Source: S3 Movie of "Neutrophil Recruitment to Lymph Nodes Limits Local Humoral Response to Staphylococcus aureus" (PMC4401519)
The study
The authors inject inactivated or live Staphylococcus aureus under the skin of mice next to the inguinal lymph node, film neutrophils in the living node, and test whether these cells affect the local antibody response.

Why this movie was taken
It is part of the basic description of the node after local injection of killed bacteria. A LysM-GFP mouse received opsonized, heat-killed, fluorescent S. aureus bioparticles (red). Bright green cells are neutrophils; other myeloid cells carry weaker GFP. In related figure panels, blood vessels are outlined by intravenous Evans blue (gray; pinkish-gray here) and blue is second-harmonic signal from collagen. Intravital two-photon microscopy; 50 µm deep z-stacks every 12 s, about 30 min per clip, played at 20 frames/s. Two clips run one after the other: the first, labelled "Mobilization", from 2–3 h after injection (scale bar 100 µm); the second from 3–4 h (scale bar 50 µm). Added arrows mark vessels (blue) and bacterial particles (red). The exact frame of the switch is not stated.

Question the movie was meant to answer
Where are neutrophils and bacterial particles in the node during these hours, and how do they move relative to vessels and to each other?

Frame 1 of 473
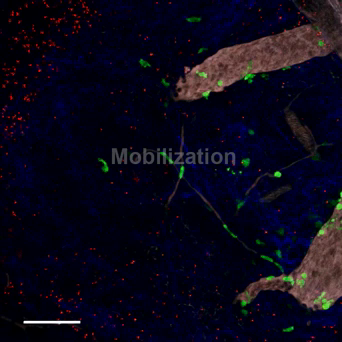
The inguinal lymph node filters lymph from the skin: incoming particles reach its sinuses and are caught largely by resident macrophages, while blood vessels deliver leukocytes. In other work, resting nodes hold few neutrophils, and inflammatory signals make them adhere to vessel walls and cross into the tissue; they can also arrive through lymphatics. Here the killed, opsonized S. aureus cannot multiply, so the experiment asks how the node recruits neutrophils to bacterial material alone, and whether they then reach it.

About two hours after injection, particles have already drained into the node, densely in one region away from the large vessels and sparsely elsewhere. Neutrophils are still relatively few and mostly associated with blood vessels. Bright, rounded cells cluster on or along the wide Evans blue-filled vessels, probably venules, while others are stretched into rods along thin capillaries, as expected of cells squeezed into a narrow lumen. A few bright cells lie apart from any visible vessel, so some have probably already entered the tissue; the dimmer ones may be other myeloid cells. Almost none sit in the particle-rich region. This suggests an early stage of recruitment, but a single projected frame cannot separate adherent, crossing and overlying cells, or show direction.

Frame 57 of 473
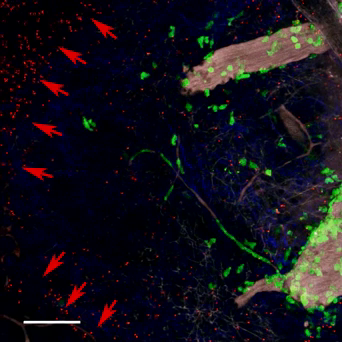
Neutrophil recruitment from the blood has accelerated, and the large venule is its main site. Scattered bright cells on its wall have become a nearly continuous layer, densest along one edge and at the junction with its side branch, while the upper vessel gains fewer. In other tissues this pattern follows endothelial activation, when selectins and then integrins hold neutrophils against flow; here the trigger is probably cytokines and chemokines from cells that took up particles. In the capillary leading to the venule, separate rod-shaped cells have become an almost unbroken train, suggesting that neutrophils enter or stop faster than they clear.

More neutrophils also lie outside the vessels, mostly close to them, which fits exit across the wall, though no single crossing can be followed. The imaged depth has shifted, bringing fine fibres into view, but venule accumulation began earlier. The arrowed particle-rich region remains almost free of neutrophils, so recruitment precedes contact with most of the bacterial material.

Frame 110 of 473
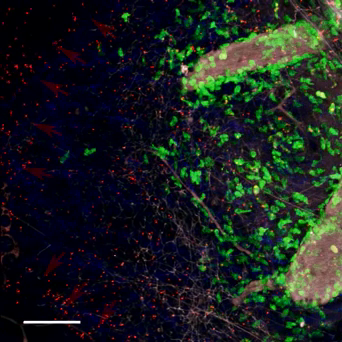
Recruitment has moved from the vessel wall into the tissue. Neutrophils first become denser beside the large venule, then spread through the stroma between the vessels; the upper vessel acquires its own dense coat and surrounding cells later. This order fits adhesion followed by exit across venule walls, although individual crossings are unresolved and drift in depth may add some cells. Many extravascular cells are irregular or elongated, as expected of amoeboid crawling. The capillary train proved transient: its rods thin out and largely disappear, leaving cells mainly alongside, so those neutrophils probably moved on or left the lumen.

Several neutrophils now overlap particle signal, consistent with contact or uptake. Opsonins would favour uptake through Fc or complement receptors, but overlap in projection cannot prove it. These encounters involve the sparse particles between the vessels; the particle-rich region still holds very few neutrophils. Its apparent loss of particles probably reflects the depth drift, since no neutrophil influx accompanies it.

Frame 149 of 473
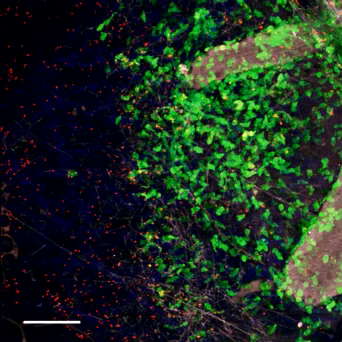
Neutrophils are now building a dense infiltrate in the stroma between the vessels, with its edge advancing toward the particle-rich region. Separate cells merge into an almost continuous mass, first near the end of the upper vessel and then farther out, while tissue nearer the large venule fills less. The upper vessel keeps a dense coat, apart from brief local thinning near its end, and the sparser coat of the large venule does not shrink further. New adhesion therefore probably keeps pace with exit, although changing depth, which hides the thin capillaries, makes the coats hard to compare. The cells' irregular shapes fit crawling toward attractants, perhaps reinforced by neutrophil signals such as LTB4, which drives swarming in other tissues, but the direction of most individual cells is unresolved.

Particle overlap is more frequent, especially along the leading edge, suggesting that advancing neutrophils contact or ingest bacterial material. Beyond it, one isolated cell overlapping particles stays in place through the later part of the interval, as expected of a phagocyte pausing to feed. Most of the particle-rich region is still unreached.

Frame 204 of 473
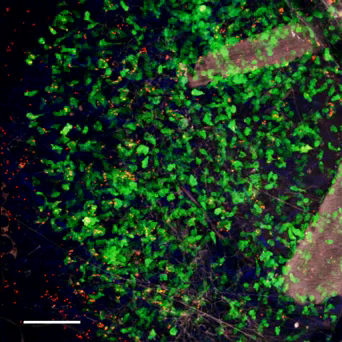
Neutrophils now sweep into the particle-rich region as a broad front, bringing the infiltrate to most of the visible bacterial material. The edge advances about 120–170 µm, slowly at first and then faster, while the mass behind it loosens into separate cells and the large venule's coat thins. The node is therefore probably redistributing cells that have already left the blood, beyond any continued recruitment. Directed crawling now has direct support: one unusually bright cell, apparently the same throughout, travels roughly 320 µm from the stroma between the vessels toward the front, and a second covers about 260 µm on a nearly straight path in the same direction. At 12 s per frame both move at about 30 µm/min.

Particles within the infiltrate now mostly overlap neutrophils in groups, while those beyond the edge remain scattered, which fits capture and uptake. One particle cluster stays in place as neutrophils gather around it. It may mark a particle-laden macrophage or feeding neutrophils that attract others, as LTB4 relay does elsewhere; neither the cell type nor the signal is shown.

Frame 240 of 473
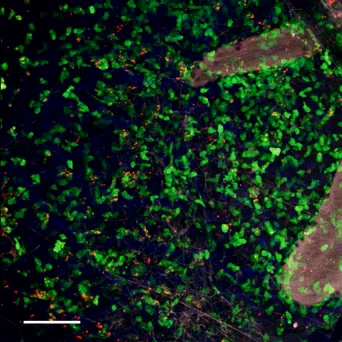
The neutrophil front has crossed the remaining particle-rich region and left the field, so the compact infiltrate becomes a loose patrol across the tissue. Its edge moves at least another 60 µm. Behind it, the dense aggregates break up early in the interval and the infiltrate thins.

The stationary particle cluster stays in place while the neutrophils around it disperse. This favours a resident particle-laden cell, perhaps a macrophage, over neutrophils feeding at a fixed site, and suggests the gathering was a transient swarm. In the newly reached region, scattered particles give way to groups that mostly overlap neutrophils, as expected if cells are collecting and ingesting them.

Meanwhile, the sparse stroma beside the large venule fills with neutrophils, and the upper vessel's surface coat thins while cells remain dense beneath it. Continued exit from blood probably feeds this second wave, although crawling from neighbouring tissue could contribute.

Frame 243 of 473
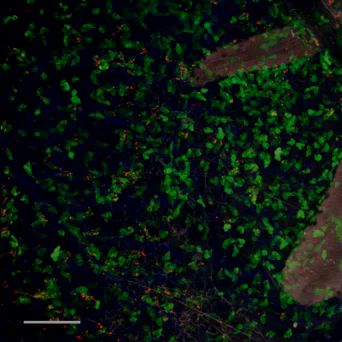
The infiltrate keeps patrolling, with no visible change in recruitment over these few frames. The overall dimming affects even the scale bar, so it is a fade at the end of the clip and not loss of GFP, dye or particles.

Individual neutrophils still crawl and reshape. One very bright cell in the formerly particle-rich region moves steadily by about 15 µm, a fast amoeboid pace if frames are 12 s apart. Another, between the vessels, shifts only a few micrometres as it elongates. Some cells over the large venule change shape and shift slightly between frames instead of being swept away, which fits adherent or perivascular cells.

Several particle groups, including those by the tip of the upper vessel and between the vessels, hardly move while nearby neutrophils do. They are probably held by stationary phagocytes, either resident macrophages or neutrophils paused after uptake; this short interval cannot distinguish them.

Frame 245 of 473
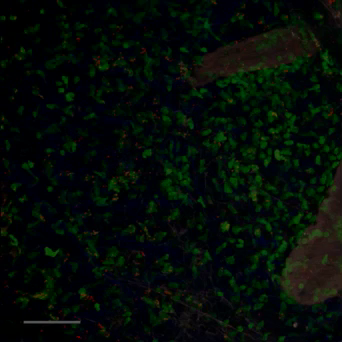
The infiltrate remains a loose patrol, and nothing over these two steps suggests a change in recruitment; the deepening fade also dims the scale bar, so it carries no biological information. Individual neutrophils keep crawling by remodelling their shape. The very bright cell in the formerly particle-rich region advances roughly another 10 µm and spreads from a compact body into a forked one, probably two competing actin-driven protrusions, as amoeboid cells often form when choosing a path.

Between the vessels, a bright neutrophil stays almost in place while nearby particle signal shifts from its edge to overlap its body. This fits contact or early uptake, but overlap in the projection cannot establish engulfment.

On the large venule, one cell stays put while changing shape, again fitting adhesion or a perivascular position; others are no longer identifiable. The main particle groups also hold position, consistent with retention by slow or stationary phagocytes.

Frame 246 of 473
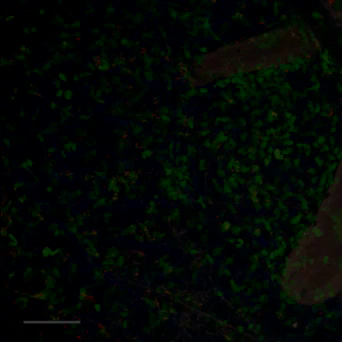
The node stays in its loose patrol, and this single step shows no change in recruitment; the fade continues and says nothing about GFP or the particles. What it adds is how unevenly neutrophils move. The very bright cell in the formerly particle-rich region, which had just advanced about 10 µm, now stays almost in place while its forked outline broadens. This fits a brief pause, perhaps while competing protrusions settle a new direction, as amoeboid cells commonly do.

Between the vessels, two cells overlapping particle signal hold position while some neighbours elongate or shift. In one, the signal remains over the cell body, which modestly strengthens the case for attachment or uptake, although projection still leaves engulfment unproven.

On the large venule, the same isolated cell stays put, again favouring an adherent or perivascular position over free flow. A small round cell nearby is no longer distinct, but the dimming prevents reading this as detachment or exit.

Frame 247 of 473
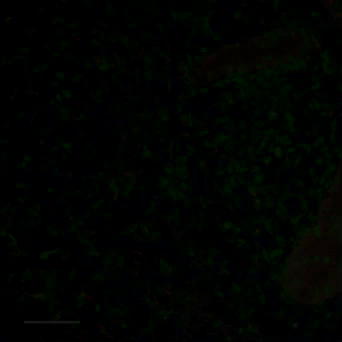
The node remains in its loose patrol, with no resolvable change in recruitment. The clip has almost faded to black, so apparent losses of dim cells, particles or vessel dye cannot be read as exit, killing or leakage.

The particle-associated cells are what remain readable. Between the vessels, at least two neutrophils overlapping particle signal keep their positions, and the signal stays with them, again fitting attachment or uptake by paused cells. Two particles just beside one of them also stay put and separate from its body, so this neutrophil does not visibly collect them in this step; they may be held by a dimmer or unlabelled cell, or by the stroma.

The very bright cell in the formerly particle-rich region also stays nearly in place, extending its pause, though its finer protrusions are no longer resolved. At least one cell over the large venule persists at about the same site, consistent with adhesion or a perivascular position.

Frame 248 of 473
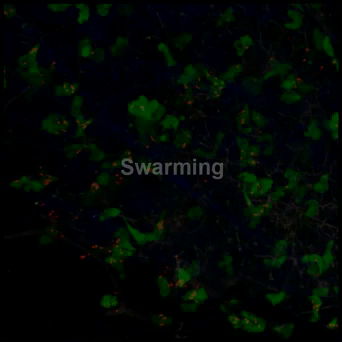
The movie has moved to its second clip, 3–4 h after injection, at higher magnification and in a field that cannot be matched to the first. Larger cells and wider spacing therefore do not mean growth or a fall in recruitment. Here neutrophils are spread through tissue with no large blood vessel in view, so the system is seen at the stage of handling bacterial material.

Most particle signal now sits on or beside neutrophils, often as several spots per cell, as expected of opsonin-driven uptake, though projection cannot separate ingested from attached particles. Some particles remain apart from bright cells, notably a scattered line along the sparsely populated margin, and may be held by dimmer phagocytes or matrix.

Neutrophils are rounded, elongated or drawn out into long extensions, fitting a mix of paused and crawling cells. A few touch in tight groups, one carrying little visible particle signal. The authors label this clip "Swarming", but one frame cannot show cells converging.

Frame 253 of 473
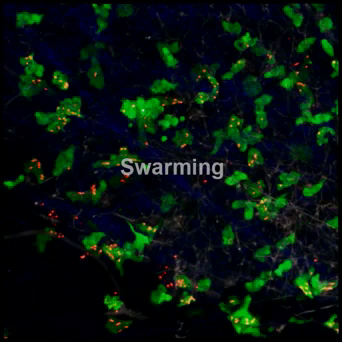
The node is now sorting neutrophils into small, shifting groups around bacterial material, giving the first direct sign of the gathering that the "Swarming" label implies. Near the lower margin, two neutrophils with little particle signal converge on one particle-bearing group within about a minute. One bends and crawls between one and two body lengths to the particles at its edge. The other, already drawn out with a long thin tail, hardly shifts its body but broadens at the opposite end until it joins the group. Other neutrophils draw together nearby and around particle-bearing cells on the opposite side. Chemoattractants from feeding cells, such as LTB4, could guide this, but chance meetings remain possible over so few steps.

Gathering is not uniform: neighbours of another particle-laden cell spread apart and one crawls away, while the large, tight group with little particle signal stays in place. Overall brightening is a fade-in, so it does not show recruitment.

Several particle groups move with neutrophil bodies, strengthening the case for attachment or uptake. Those along the sparse margin stay put, probably held by matrix or dim phagocytes.

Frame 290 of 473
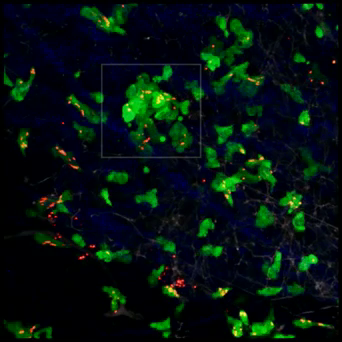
Neutrophils are building a true swarm around the tight group that had stayed in place, while other gatherings prove transient. Over roughly seven minutes this group grows slowly, then faster in the last two or three, about doubling its projected area as cells pack around a fixed core. Some arrivals carry particles, so the once particle-poor group now holds several bright clusters. Growth around a fixed centre, unlike the brief meeting and dispersal at the lower margin and toward the fibre network, favours a local, self-reinforcing attractant over chance collisions. LTB4 relay is a candidate. Small, round GFP-bright bodies beside the core barely move and were there before the expansion; they may be fragments of a dying neutrophil, a known swarm trigger elsewhere, but death is not shown.

Elsewhere, particle spots travel with crawling, reshaping neutrophils, further supporting uptake or firm attachment. One particle clump on the sparse margin remains after neutrophils visit and leave, so contact does not always clear material.

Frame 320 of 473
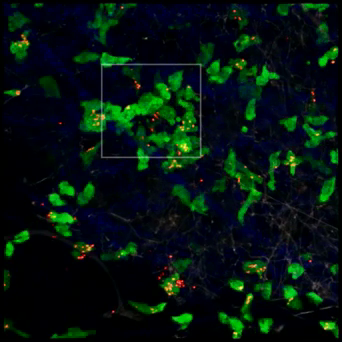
The swarm spreads and then reorganizes: over about six minutes, its compact core opens into a ring around a GFP-poor pocket. Neutrophils first extend the cluster sideways. Near midway, the pocket clears around a particle group that then moves little, while surrounding cells form arcs along its edge. Later the ring loosens into lobes, one shifting outward and another gathering particle-bearing cells. The pocket may contain a GFP-negative, particle-laden cell such as a macrophage, or remains of a dying cell; neither is identified. The opening suggests that the attractant focus has moved or multiplied, or that neutrophils are becoming less responsive to it, as GRK2-dependent desensitization does elsewhere, including infected lymph nodes (PMC9038224). One small round body stays fixed until neutrophils crowd its site, then is no longer distinct; it could be engulfed or merely covered.

On the sparse margin, arriving neutrophils overlap particles that had lain scattered, but several of those particles keep their positions beneath or beside the visitors. This shows contact without showing collection. Part of the larger clump also persists beside neutrophils, so clearance remains uneven.

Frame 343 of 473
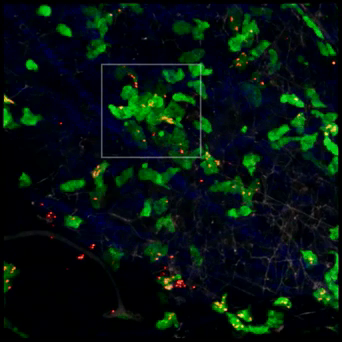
The swarm is shedding cells and shrinking toward a smaller core. Its particle-laden side lobe separates early and moves away; later another particle-bearing group leaves the opposite side. The central pocket persists for several minutes, then shrinks as brighter neutrophils pack beside it and dimmer cells occupy its edge. A small round GFP-bright body is distinct again close to where one had been crowded over, so covering by neighbours probably explains its disappearance better than engulfment. Swarm attractants are probably weakening or shifting, or neutrophils are losing sensitivity to them, while new gatherings form elsewhere, including near the fibre network.

A short particle chain travels about three neutrophil lengths in the swarm's direction without a bright cell body, and slows beside a dim, rounded GFP cell still well outside the swarm. Only a faint GFP haze surrounds it, so a dim motile phagocyte, perhaps a monocyte or dendritic cell, probably carries it, and neutrophils may not be the only transporters.

Along the sparse margin, neutrophils leave and expose particles again, so much of their overlap was contact without removal, or involved particles the visitors carried with them. Likewise, one neutrophil touches a small round GFP-bright body beyond the swarm and departs without clearing it.

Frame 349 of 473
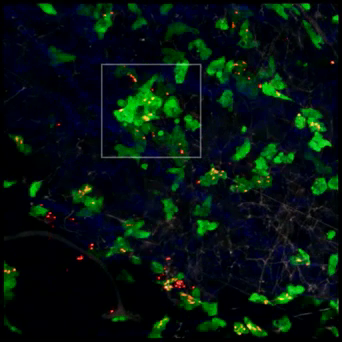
The swarm core is tightening as cells leave its flanks. Over about a minute, a particle-bearing part of the cluster moves inward, a small GFP-poor pocket reappears beside it, and a neighbouring neutrophil separates. The centre therefore probably still holds cells locally, although the wider gathering has weakened.

The moving particle chain seen earlier stops short of the swarm, several neutrophil lengths from its edge, beside the dim, rounded GFP cell. Its carrier may have paused there or passed near it. A bright neutrophil already carrying particles crawls to this spot, trailing a thin tail like a retracting uropod. It reaches one particle of the chain midway and then stays with it, consistent with attachment or early uptake. One load therefore need not stop a cell from contacting more, and bacterial material may change hands between phagocytes. Bright neutrophils also move in beside another dim GFP cell close by that holds several particles and barely moves, probably a less motile phagocyte.

Contact often leaves material behind: one neutrophil passes the particle clump on the sparse margin and another briefly meets the small GFP-bright body, yet both remain.

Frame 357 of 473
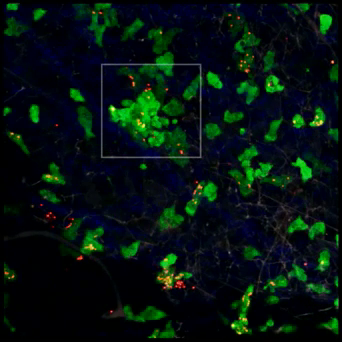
The swarm core is repacking. A neutrophil just outside it crawls in early, and by about midway bright cells have closed the small GFP-poor pocket. The pocket is therefore probably a shifting gap between cells, not a fixed object; this weakens the idea of a single unlabelled cell at its centre. A separate short particle chain at the core's edge, almost fixed since the ring opened, still holds its place while neutrophils move around it, so it is probably held by a stationary cell or matrix.

Elsewhere gatherings form and dissolve within a minute. The neutrophil with the thin tail retracts it, rounds up with particles over its body and separates from its neighbours, while the bright cells beside the dim particle-bearing cell also disperse. Two others pass the small round GFP-bright body beyond the swarm, which again persists.

Particle-laden cells also attract company: one neutrophil crawls about three body lengths to a particle-bearing cell and stays beside it as that cell elongates, its particles moving with it. Local attractants would explain this, though chance contact remains possible. On the sparse margin, a neutrophil covers some isolated particles, but part of the clump remains.

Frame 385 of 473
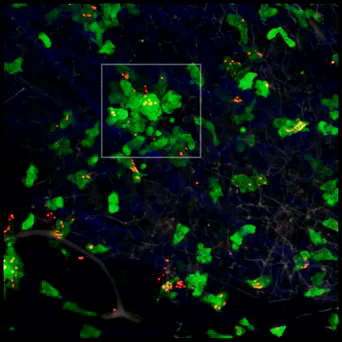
The swarm persists by exchanging cells rather than holding a fixed membership. Over about five and a half minutes its core reshapes repeatedly, broadens, then loosens at the end as a gap opens toward the lower flank. That gap exposes small, round GFP-bright bodies beside the core. Fragments of dying neutrophils or rounded cell parts are both possible, so a damage source remains plausible but unproven.

Meanwhile a particle-bearing neutrophil from a group outside the swarm crawls about four body lengths to its edge, carrying its particles. This fits chemotaxis toward a still-active swarm, although chance is possible for one cell. A second gathering begins beyond the sparse margin, where a particle-bearing cluster at the limit of the view grows from about one cell's area to three.

Near the fibre network, bright neutrophils come and go while two dim particle-bearing cells move slowly and finally meet, probably less motile phagocytes. A long-isolated particle is overlapped by a particle-bearing neutrophil only at the end, so uptake is uncertain. On the sparse margin the clump again outlasts its visitors, and particles nearby are exposed as neutrophils leave.

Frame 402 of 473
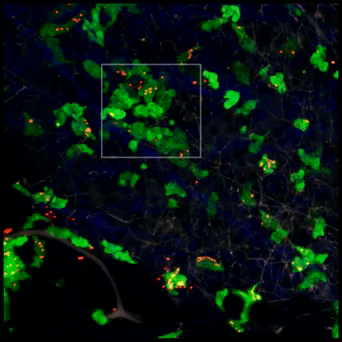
A second, particle-rich cluster is swelling beyond the sparse margin while the first swarm keeps turning over. Bright neutrophils join it and line up along a thin curved strand leading to it, and its visible area roughly doubles in about three minutes. This fits a new attractant focus, although part of it lies outside the view. The first swarm's core packs and reshapes, then opens into separate rows at the end, exposing particles that stay put.

The particle-laden neutrophil that had just crawled to the swarm's edge does not join. It skirts the lower flank, carries on past and meets a small side group, so its approach is weak evidence of attraction. In contrast, a particle chain with no bright cell body travels more than two neutrophil lengths to the swarm's edge. It came from beside the dim particle-bearing cells where the earlier chain had stopped, so it could be the same carrier or a new one; either way a GFP-dim motile phagocyte remains likely.

Near the fibre network, an overlapping pair of particle-bearing neutrophils separates. The heavily loaded one crawls over two body lengths away with its cargo, consistent with uptake that does not stop migration. On the sparse margin, a bright neutrophil overlaps much of the persistent clump, but uptake remains uncertain.

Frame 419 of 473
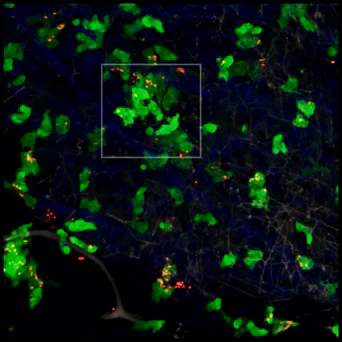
The swarm is recruiting again while its core compacts. Two bright neutrophils meet just outside, crawl in together within about a minute, separate, and settle against the core. Later a third approaches by more than three body lengths, almost straight. These near-simultaneous inward paths strengthen the case for a still-active chemoattractant. The lower-left flank empties meanwhile, so arrivals again accompany losses. The second cluster, beyond the sparse margin, keeps its enlarged size, so two gatherings now coexist. The travelling particle chain slows to a creep at the swarm's edge, so its unseen carrier may respond to local stop or adhesion cues.

The third neutrophil covers a small round GFP-bright body on its way, then leaves it behind: such bodies neither stop cells nor are readily cleared. Toward the fibre network, the heavily loaded neutrophil gathers its particles at one end before neighbours join it.

On the sparse margin, the bright neutrophil's overlap with the clump proves temporary. A dimmer particle-bearing cell then crawls there and stays to the end of the interval, either a slower phagocyte or another visitor, and many particles remain exposed.

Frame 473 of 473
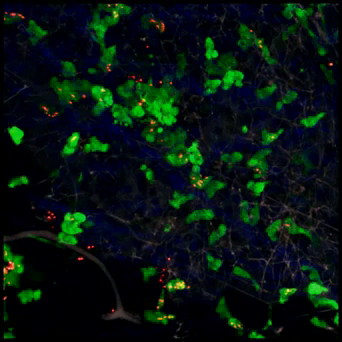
The swarm outlasts the clip without settling, alternating between packing and loosening. Its core tightens within about four minutes, opens around a central group of particles, splits into lobes, then packs again. Late in this sequence, neutrophils vacate its upper edge, leaving several particles in place, probably held by dim cells or matrix. Local attractants therefore probably still operate, with cell gain and loss roughly balanced.

A heavily loaded neutrophil crawls about three body lengths toward the swarm's lower flank, keeping its cargo, and finally overlaps a long-isolated particle that an earlier visitor had passed by. The second cluster, beyond the sparse margin, follows a different course: it stays large for the first four or five minutes while exposed particles build up in it, then loses more than half its visible area as cells leave. The two gatherings therefore rise and fall independently, as expected of local signals, although the second is only partly in view.

On the sparse margin, the dim particle-bearing cell departs and leaves particles behind. Bright neutrophils later reach the clump, and one covers much of it, but uptake remains unproven. Carrying bacterial material and clearing it thus remain separate: some neutrophils transport particles while other deposits persist despite repeated contact.

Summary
Particles draining from the skin are retained in the node, and neutrophils, apparently supplied by inflamed venules, then crawl to them. Times assume 12 s per frame, which makes the clips about 49 and 45 min, longer than the stated 30 min, so they are approximate.

At 2 h, neutrophils were few and mostly associated with vessels, while particles lay densest away from them. By 11 min into the first clip, neutrophils coated the large venule and filled a capillary. By 22–30 min they formed an infiltrate in the stroma, and by 41–48 min a front had crossed the particle-rich region, leaving a loose patrol. Depth drift affects cell density but not the overall sequence.

In the second clip, from 3 h in another field, many neutrophils moved with particles. One group grew into a swarm by about 8 min, opened by 14, shrank by 19, drew new arrivals around 34, and still persisted at the end. A second cluster, partly outside the view, grew from about 27 min, was largest near 39 and then more than halved. Cells kept joining and leaving, which fits local, changing attractants.

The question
The movie answers partly. Location is clear: neutrophils begin mainly at vessels, apart from most particles (frames 1–57), then occupy the stroma and the particle-rich region (110–240). Two bright cells crawled about 260–320 µm with the front (149–204). That order supports exit from blood, the main route in other work (PMC8393351), but no crossing was resolved, and arrival through lymphatics is not excluded.

Movement relative to each other is clearer in the second clip. Neutrophils converge and disperse (253–343, 402–473), and particle spots travel with some of them (290, 385–402). Uptake is likely, but projection cannot separate ingested from attached particles. Most particles hardly move unless carried. The second clip has no large vessel in view, so it says little about vessels.

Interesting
1. Particle chains moved without a bright cell body. One travelled about three neutrophil lengths and stopped beside a dim GFP cell short of the swarm, where a bright neutrophil reached one of its particles (frames 320–349). Another left that neighbourhood and reached the swarm's edge (377–419); it may be the same carrier. GFP-dim phagocytes, such as monocytes or dendritic cells, may carry bacteria and hand some over. Transport is fairly certain; the carrier and any transfer are not. Monocyte and dendritic-cell reporters, followed in 3D, would identify it.

2. Some particles on the sparse margin kept nearly the same positions from frame 290 to 473 despite neutrophil visits. Matrix or resident macrophages may hold them out of reach. Persistence is well supported; the cause is a guess. Macrophage labelling or depletion and pH-sensitive particles would test retention and uptake.

3. Small, round GFP-bright bodies beside and beyond the swarm stayed nearly fixed for long periods; those beside the core preceded its growth. They could be fragments of dying neutrophils that help start swarming. Confidence is low, because one beyond the swarm was passed by several cells without a lasting gathering, and human neutrophils can swarm on heat-killed S. aureus without visible cell death (PMC9038224). A death dye, then laser damage to one neutrophil with or without LTB4-receptor blockade, would test this.

